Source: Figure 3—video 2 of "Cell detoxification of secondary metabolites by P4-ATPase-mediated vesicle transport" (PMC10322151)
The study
B. bassiana, an insect-pathogenic fungus, tolerates the antifungal compounds cyclosporine A and FK506. The authors study BbCrpa, a P4-ATPase (a family of membrane proteins known as phospholipid flippases), in connection with this tolerance, and examine where it is located in the cell.

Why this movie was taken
It is part of the live localization work. A living B. bassiana hypha expresses eGFP::BbCrpa (green, the P4-ATPase tagged at its N-terminus) and mRFP::PH-OSBP (red, a marker of the trans-Golgi network, TGN, and of vesicles derived from it). Hyphae were grown 48–72 h in liquid Czapek-Dox medium and imaged by confocal microscopy; no drug treatment is mentioned for this movie. Single panel, two colours merged; a white box marks a region of interest that the caption does not explain. About 1 s per image pair; the printed clock runs from about 8.7 s to 2 min 7 s. Scale bar 5 µm.

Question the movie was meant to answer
How are the BbCrpa and TGN-marker signals arranged relative to each other in a living hypha, and do they move or change over time, and where?

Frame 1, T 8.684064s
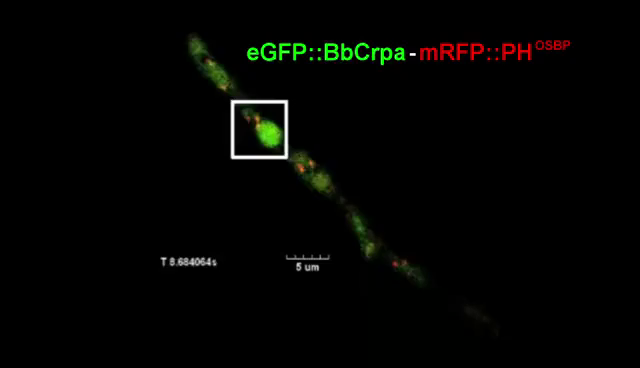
This hypha carries a tagged lipid flippase, eGFP::BbCrpa, alongside a TGN reporter, mRFP::PH-OSBP. In other eukaryotes, P4-ATPases move phospholipids from the lumenal or outer leaflet of a membrane to its cytosolic leaflet, which helps vesicles form at the TGN and endosomes. The PH domain of OSBP recognises PI4P together with Arf1, so it marks the TGN and carriers that keep this identity. From there, cargo can go to the plasma membrane, endosomes or vacuole, and the movie asks which of these compartments BbCrpa shares with the marker and whether they move.

At the start, BbCrpa is concentrated in one rounded compartment about 3 µm across, in the boxed segment. It is probably a vacuole, though no vacuolar dye confirms this; in Verticillium dahliae, the flippase VdDrs2 was also found at the TGN, vacuoles and plasma membrane (PMC9443849). The signal fills the body instead of outlining it, which could mean that flippase-bearing membrane has been taken inside or that eGFP has been released there; an out-of-focus membrane is a weaker alternative. A diffuse marker-channel haze also fills the body, without forming puncta inside. Three TGN-marker puncta lie at one side: one on the body's rim with BbCrpa, one just off its end, and a dimmer one further away. Neighbouring segments hold similar puncta, and a fainter rounded body with a similar marker haze but less than half the BbCrpa signal. This single frame shows proximity, not delivery.

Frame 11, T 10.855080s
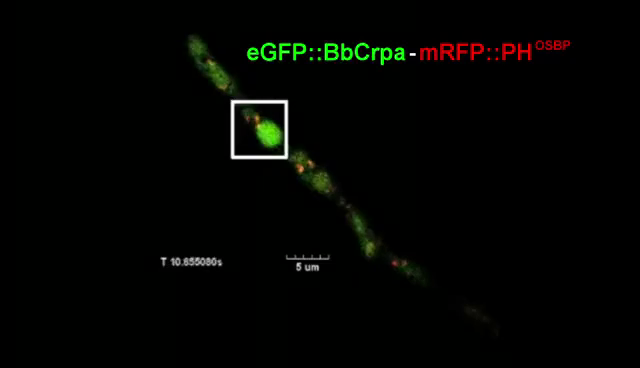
Nothing is visibly delivered or rearranged over these 2.2 s. The TGN-marker puncta beside the BbCrpa-filled body keep their places, as do the pair in the next segment, and the body holds its size and strong, filled BbCrpa signal. Small shifts in puncta brightness are no larger than scan-to-scan noise.

The stillness does say something about the puncta. In other filamentous fungi, motor-driven early endosomes travel at roughly 2 µm per second, so they would have moved several micrometres by now. These puncta behave more like Golgi elements or slow, possibly tethered late carriers; in budding yeast, Golgi cisternae mature over minutes. The puncta touching the body therefore remain next to it for at least this long, but that could be docking, a membrane contact or simple crowding in a narrow hypha. BbCrpa overlap with some puncta persists too, so it is not a chance crossing of fast-moving vesicles.

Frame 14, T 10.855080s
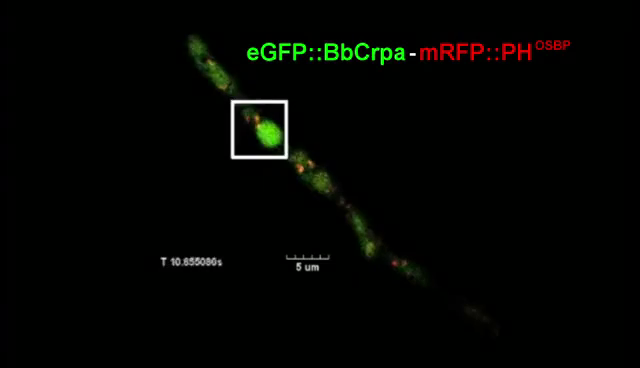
The hypha shows no new behaviour here, because the printed clock has not advanced and this is the same scan shown again. The BbCrpa-filled body, the TGN-marker puncta against its side and the puncta in the neighbouring segments are all unchanged. That match says nothing about how stable these compartments are.

The case for slow or tethered puncta therefore still rests on the earlier 2.2 s interval. That is long enough to argue against sustained motor-driven runs, but too short to separate docking at the probable vacuole from Golgi elements that happen to sit beside it. Delivery would be better supported if a punctum carrying both BbCrpa and the TGN marker reached the body and then lost its separate signal there, and nothing like that has been seen so far.

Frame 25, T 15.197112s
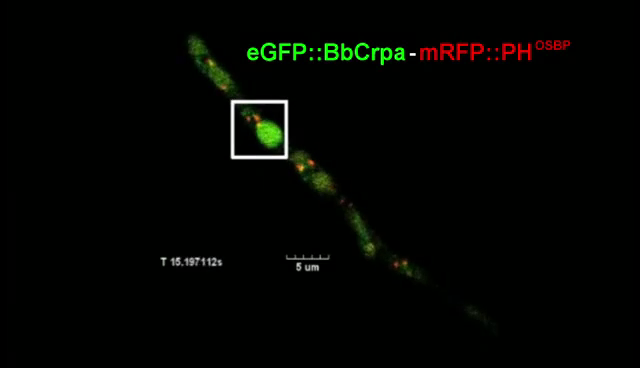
The TGN-marker puncta stay put for another 4.3 s, about 6.5 s in all, so the rim punctum's contact with the BbCrpa-filled body is longer-lived than a passing encounter. The punctum at the body's edge still carries both signals, and the pair in the next segment keeps its spacing. That fits slow Golgi elements or tethered carriers, and no fusion is visible. One of that pair looks richer in BbCrpa and its partner richer in TGN marker by the end, but the differences are too close to scan noise to call maturation or sorting.

The body itself remains strong in BbCrpa, with only diffuse marker-channel signal inside and no TGN-like punctum. PH-OSBP is a cytosolic reporter that should fall off once a membrane loses PI4P or active Arf1, so a lack of bright marked membrane inside does not rule out delivery from the TGN. The diffuse signal could be reporter taken up with cytosol, out-of-focus cytosolic reporter, autofluorescence or spillover from the other channel. P4-ATPase N-termini normally face the cytosol, so if the body is a vacuole, eGFP in its lumen probably arrived on internalised membrane, for example by multivesicular-body or autophagic routes.

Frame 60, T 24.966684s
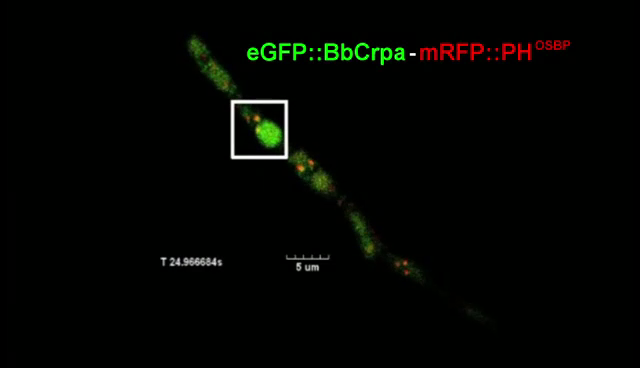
The rim punctum carrying both BbCrpa and the TGN marker has now shifted along the edge of the BbCrpa-filled body. It held its place at the end facing the other puncta until 23.9 s, then by the next scan at 25.0 s lay about 0.6 µm further along the flank, still touching the body and separated from its neighbour. The late, short step suggests a carrier or late Golgi element that is loosely held at the probable vacuole's surface and can slide or re-dock, perhaps by a brief cytoskeletal pull or tethered diffusion. One punctum leaving focus as another enters could look the same.

This qualifies the earlier picture of fixed puncta: contact with the body has persisted, but the contact site has not. Both signals remain on the punctum, so no fusion or loss of TGN identity is visible. The pair in the next segment stays put, so the hypha as a whole did not shift.

In the distant, thinner segment, a third TGN-marker punctum builds up beside the two already there, from a trace near 18 s to a distinct spot by 24-25 s. A membrane gaining PI4P or active Arf1 would do this without travelling, as in TGN formation, but slow drift into focus is equally possible.

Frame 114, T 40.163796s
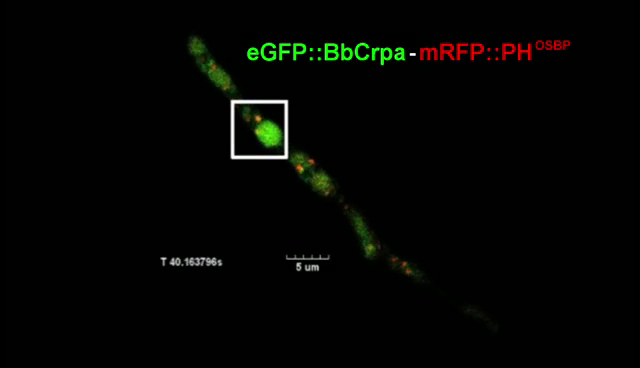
The punctum carrying both BbCrpa and the TGN marker has settled at its new site: after creeping a further 0.2-0.3 µm by about 30 s, it stays on the flank of the BbCrpa-filled body, with its neighbour still separate, just off the body's end. The earlier slide therefore looks like a brief step between two resting positions, not the start of a steady run, which fits re-tethering at the probable vacuole's surface. It is also possible that this is a late Golgi element held there by crowding. Neither punctum is seen to merge, so delivery remains unshown, and the body gains no obvious TGN marker.

The next segment's pair holds its spacing, but the member nearer the opposite wall starts to dim from about 36 s. At the far end of the fainter rounded body, a weak mixed spot starts to brighten at about the same time. Between the pair and that body lies a dark, rounded space edged by BbCrpa, visible when successive scans are taken together; it is probably another vacuole or large endosome, without the filling seen in the boxed body. In the distant, thinner segment, one TGN-marker punctum moves about 0.7 µm between 31 and 35 s while its neighbours hold still, suggesting a local step, although focus changes could contribute.

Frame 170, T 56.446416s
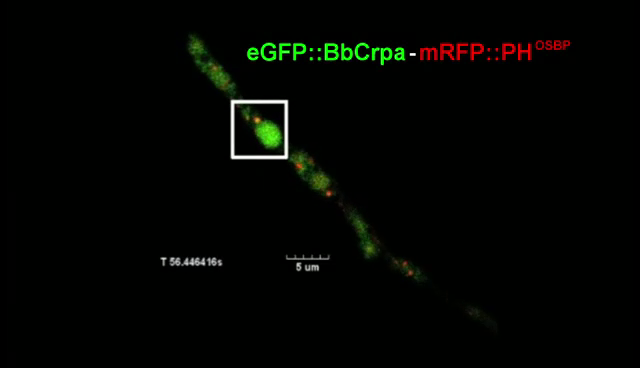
The punctum that carried both BbCrpa and the TGN marker disappears abruptly from the flank of the BbCrpa-filled body. Its marker signal dips in one scan near 50 s, recovers by 52 s, shifts slightly outward and holds until 55.4 s, then falls by more than half by 56.4 s. BbCrpa drops at the same place and time. Release of PH-OSBP after loss of PI4P or Arf1 would leave BbCrpa behind, so departure or drift out of focus explains this better; fusion is possible, but the body gains no visible TGN marker. Meanwhile the neighbour moves about 0.2 µm closer near 44.5 s and now touches the body's end, keeping both signals.

In the next segment, the punctum at the far end of the fainter rounded body gains TGN marker steadily until about 52 s, then levels off. BbCrpa rises with it until about 48 s, then falls back while the marker stays high, so the spot goes from mixed to marker-dominated. Recruitment of reporter as PI4P or active Arf1 rises would fit the later part, but the joint early rise fits movement into focus too. Over the same period, one member of the pair loses about half its marker signal, along with its BbCrpa, while its partner changes little.

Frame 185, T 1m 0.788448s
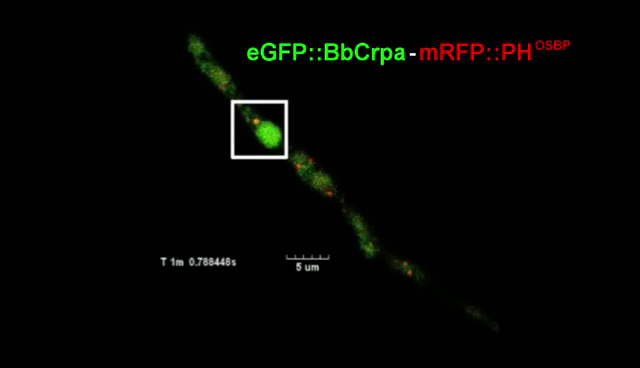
The punctum that disappeared from the flank of the BbCrpa-filled body leaves at most a trace. A small, weak spot carrying both signals is visible at the same site at 58.6 s, but it is barely distinguishable in the scans before and after. This keeps completed fusion unproven: a dim carrier hovering at the edge of focus would come and go like this, and so would a different carrier passing the same place. One scan cannot decide between them.

Its neighbour at the body's end stays in contact and keeps both BbCrpa and the TGN marker. It looks broader around 58.6-59.7 s and is compact again at 60.8 s, so the change in shape is brief and probably reflects tilting or focus. The marker-rich punctum at the far end of the fainter body persists, supporting a lasting TGN-type membrane there. The probable vacuole still gains no visible TGN marker.

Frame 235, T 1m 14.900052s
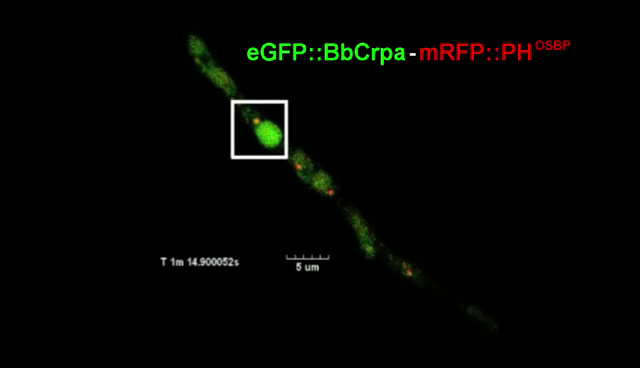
One punctum of the pair in the next segment loses most of its remaining TGN-marker signal. Already dimming since about 36 s, it holds at roughly half strength until about 1 min 4 s and is a faint trace by 1 min 8 s. Its partner stays bright, so bleaching across the hypha is an unlikely cause. BbCrpa fell along with the marker, so drift out of focus or dispersal of the membrane fits better than release of PH-OSBP alone, as expected late in TGN maturation. No BbCrpa-only spot is clearly left behind, so maturation is not shown.

The double-labelled punctum at the end of the BbCrpa-filled body stays docked and is becoming richer in BbCrpa. Its marker signal is steady, while its BbCrpa-to-marker ratio is about 20-25% above that of the first 50 s. The pair's surviving member keeps a constant ratio, so bleaching of the marker cannot explain the shift. A late Golgi element acquiring flippase would look like this, though closer contact with the bright body could add some signal. No distinct spot returns to the flank, so whether that carrier left, fused or lost focus remains open. The punctum at the far end of the fainter body remains marker-dominated, with BbCrpa varying from scan to scan.

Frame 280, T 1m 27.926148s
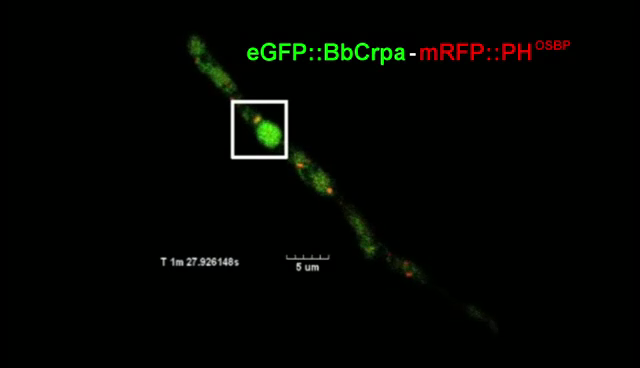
The hypha keeps its main TGN-type puncta in place over these 13 s, with no delivery visible. At the end of the BbCrpa-filled body, a double-labelled punctum remains in contact, as one has for nearly 80 s. The body stays filled with BbCrpa and gains no obvious TGN marker. Such a long stay favours a resident late Golgi element or a stable tether over a carrier about to fuse. Its BbCrpa share goes on rising slowly while its marker signal changes little, which fits a membrane accumulating flippase in place.

In the next segment, the punctum at the far end of the fainter body stays marker-dominated on average, with single mixed scans that focus, noise or slight movement of two closely apposed membranes can explain. The member of the pair that dimmed has not clearly returned, but its fate is still unknown.

In the distant, thin segment, two TGN-marker puncta become slightly more separated, by about 0.2 µm, consistent with local jostling, not motor-driven transport. At the narrow entrance to that segment, a new faint TGN-marker spot appears from about 1 min 22 s, without a visible run leading to it.

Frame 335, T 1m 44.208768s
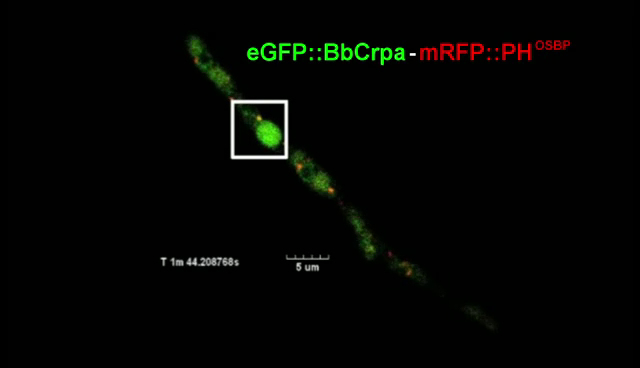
The double-labelled punctum stays docked at the end of the BbCrpa-filled body for another 16 s, but it becomes smaller and more compact. It is broad at 1 min 28 s and a small spot by 1 min 44 s, shifted about 0.2-0.3 µm along the body's edge. Its peak marker signal barely changes, so slow loss of PI4P-bound reporter is unlikely; a late Golgi element that has shed some membrane, tilted or rounded up would look like this. BbCrpa and marker are now about equal in it, a ratio roughly 40% higher than in the first 40 s. Its distance from the bright body is no shorter than at the start, so spillover does not explain the gain, and flippase probably has accumulated on this membrane. The body shows no matching gain in TGN marker, so delivery remains unproven.

In the next segment, BbCrpa still outlines the dark, rounded space beside the fainter body. Its long persistence makes a real vacuole or large endosome likely, with BbCrpa around its rim instead of filling it.

The distant segment changes its set of TGN-type puncta. The spot at its narrow entrance brightens to a distinct, marker-dominated punctum by about 1 min 39 s, while one of the two older puncta fades. Appearance and fading in place fit local gain and loss of PI4P or active Arf1, or focus, better than transport.

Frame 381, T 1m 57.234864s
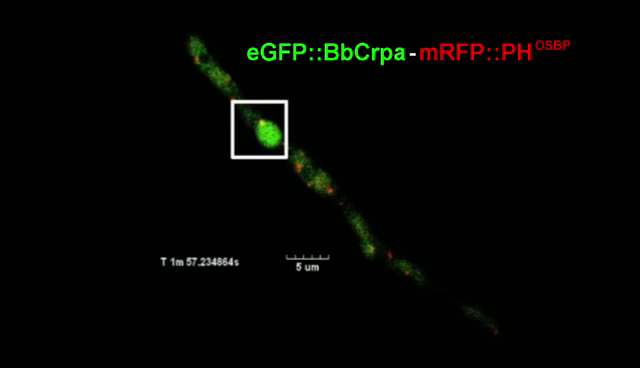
The double-labelled punctum moves inward against the BbCrpa-filled body, the closest approach to delivery so far. In a single scan, between 1 min 44 s and 1 min 45 s, it jumps about 0.5 µm and comes to overlap the rim. It then slides a little one way and back along the rim, ending about 0.6 µm nearer the body's centre than before. The quick step followed by confined sliding fits a tethered late Golgi element or carrier drawn into tighter contact with the probable vacuole. It looks richer in BbCrpa at the rim, but overlap with the bright body would cause much of that. A separate TGN-marker signal persists and none spreads inside, so it has not visibly fused; it could also be sliding over or under the body.

In the next segment, a small marker-bearing spot appears on the flank of the fainter body from about 1 min 51 s and persists. It may be a membrane regaining PI4P or active Arf1, or one entering focus. The larger puncta there hold their places. In the distant segment, the punctum at the narrow entrance stays bright, while the older one that was fading is now lost in the background.

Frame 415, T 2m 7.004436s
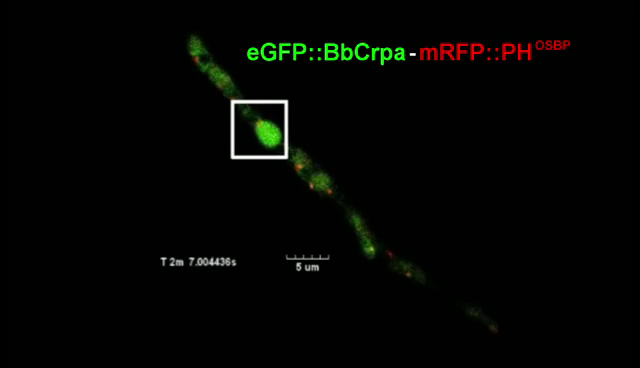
The double-labelled punctum does not complete a visible fusion with the BbCrpa-filled body. It stays compact at the rim until about 2 min 5 s, roughly 20 s after its inward jump, then in the last two scans it becomes weaker and more diffuse. Marker and BbCrpa both fall there, by about a third in the marker. A carrier emptying into the probable vacuole should lose its separate marker signal, yet some remains. Partial loss of membrane is possible, but two scans cannot exclude a focus change. The body gains no obvious TGN marker.

In the next segment, the marker-bearing spot on the fainter body's flank persists and becomes more distinct, making a lasting TGN-type membrane more likely than scan noise. The punctum at that body's far end weakens by about a fifth as this happens.

Over the two minutes, then, BbCrpa overlaps some TGN-type puncta, which mostly stay put, make short steps, or appear and fade in place, and also fills a body that has only diffuse marker-channel signal. That arrangement is compatible with TGN-to-vacuole traffic, but delivery itself was not captured.

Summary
BbCrpa, a predicted lipid flippase, occupies two main kinds of site in this hypha. It overlaps some puncta marked by PH-OSBP, which binds PI4P together with active Arf1 at the TGN, and it fills a rounded body about 3 µm across, probably a vacuole, that has only a diffuse marker-channel haze. This arrangement lasts from 8.7 s to 2 min 7 s. The puncta mostly stay put or make short steps, as expected of late Golgi elements or tethered carriers, with no long motor-driven runs seen.

At 25 s, a double-labelled punctum shifts along the body's flank, then disappears abruptly near 56 s, losing both signals. Its neighbour comes to touch the body's end near 44.5 s, and its BbCrpa-to-marker ratio climbs about 40% by 1 min 44 s. It then jumps about 0.5 µm onto the rim and weakens in the last two scans. In the next segment, one punctum gains marker from about 36 s while another dims. In the distant segment, puncta appear and fade in place. Focus changes could explain several of these events.

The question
The movie answers the question partly. It clearly shows partial overlap: some TGN-type puncta carry BbCrpa, while the large body is strong in BbCrpa without TGN-like puncta inside. The body is not free of marker-channel signal, and that signal falls by about a fifth, as elsewhere in the hypha, where bleaching is likely. It also shows limited movement, mainly at the surface of that body: the slide at 25 s and the inward jump after 1 min 44 s.

It does not show delivery. The final approach fits a carrier joining a vacuole, but marker remains at the rim at 2 min 7 s, and sliding over the body is possible. No vacuolar dye confirms this body's identity. In the companion FM4-64 movie, similar BbCrpa-filled bodies are rimmed by the dye, which supports a vacuole. In Verticillium dahliae, the flippase VdDrs2 likewise occupies the TGN and vacuoles (PMC9443849).

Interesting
1. BbCrpa fills one body strongly, yet the next segment's body has less than half as much with a similar marker haze, and a nearby dark space is only outlined throughout the movie. Vacuoles may differ in age or in how much flippase they take inside. The difference is clear for the bodies, but its cause is unknown. Test with vacuolar dyes, z-stacks and a BbCrpa tagged to separate membrane from free eGFP.

2. The punctum at the body's end gains BbCrpa relative to TGN marker over a minute, while a bright punctum in the next segment keeps a constant ratio. Flippase may accumulate as one late Golgi element matures or remains in contact with the vacuole. The ratio change is well supported, its cause is a guess. Test with fast 3D imaging and measurements of many puncta near and away from vacuoles.

3. TGN-marker puncta appear and dim independently in several segments while neighbours persist. PI4P or Arf1 may turn over on individual membranes; in budding yeast, Sec7-bearing TGN compartments last a few minutes (PMC6703704). Confidence is low because of focus, and BbCrpa often fell with the marker. Test with z-stacks and an early Golgi marker.

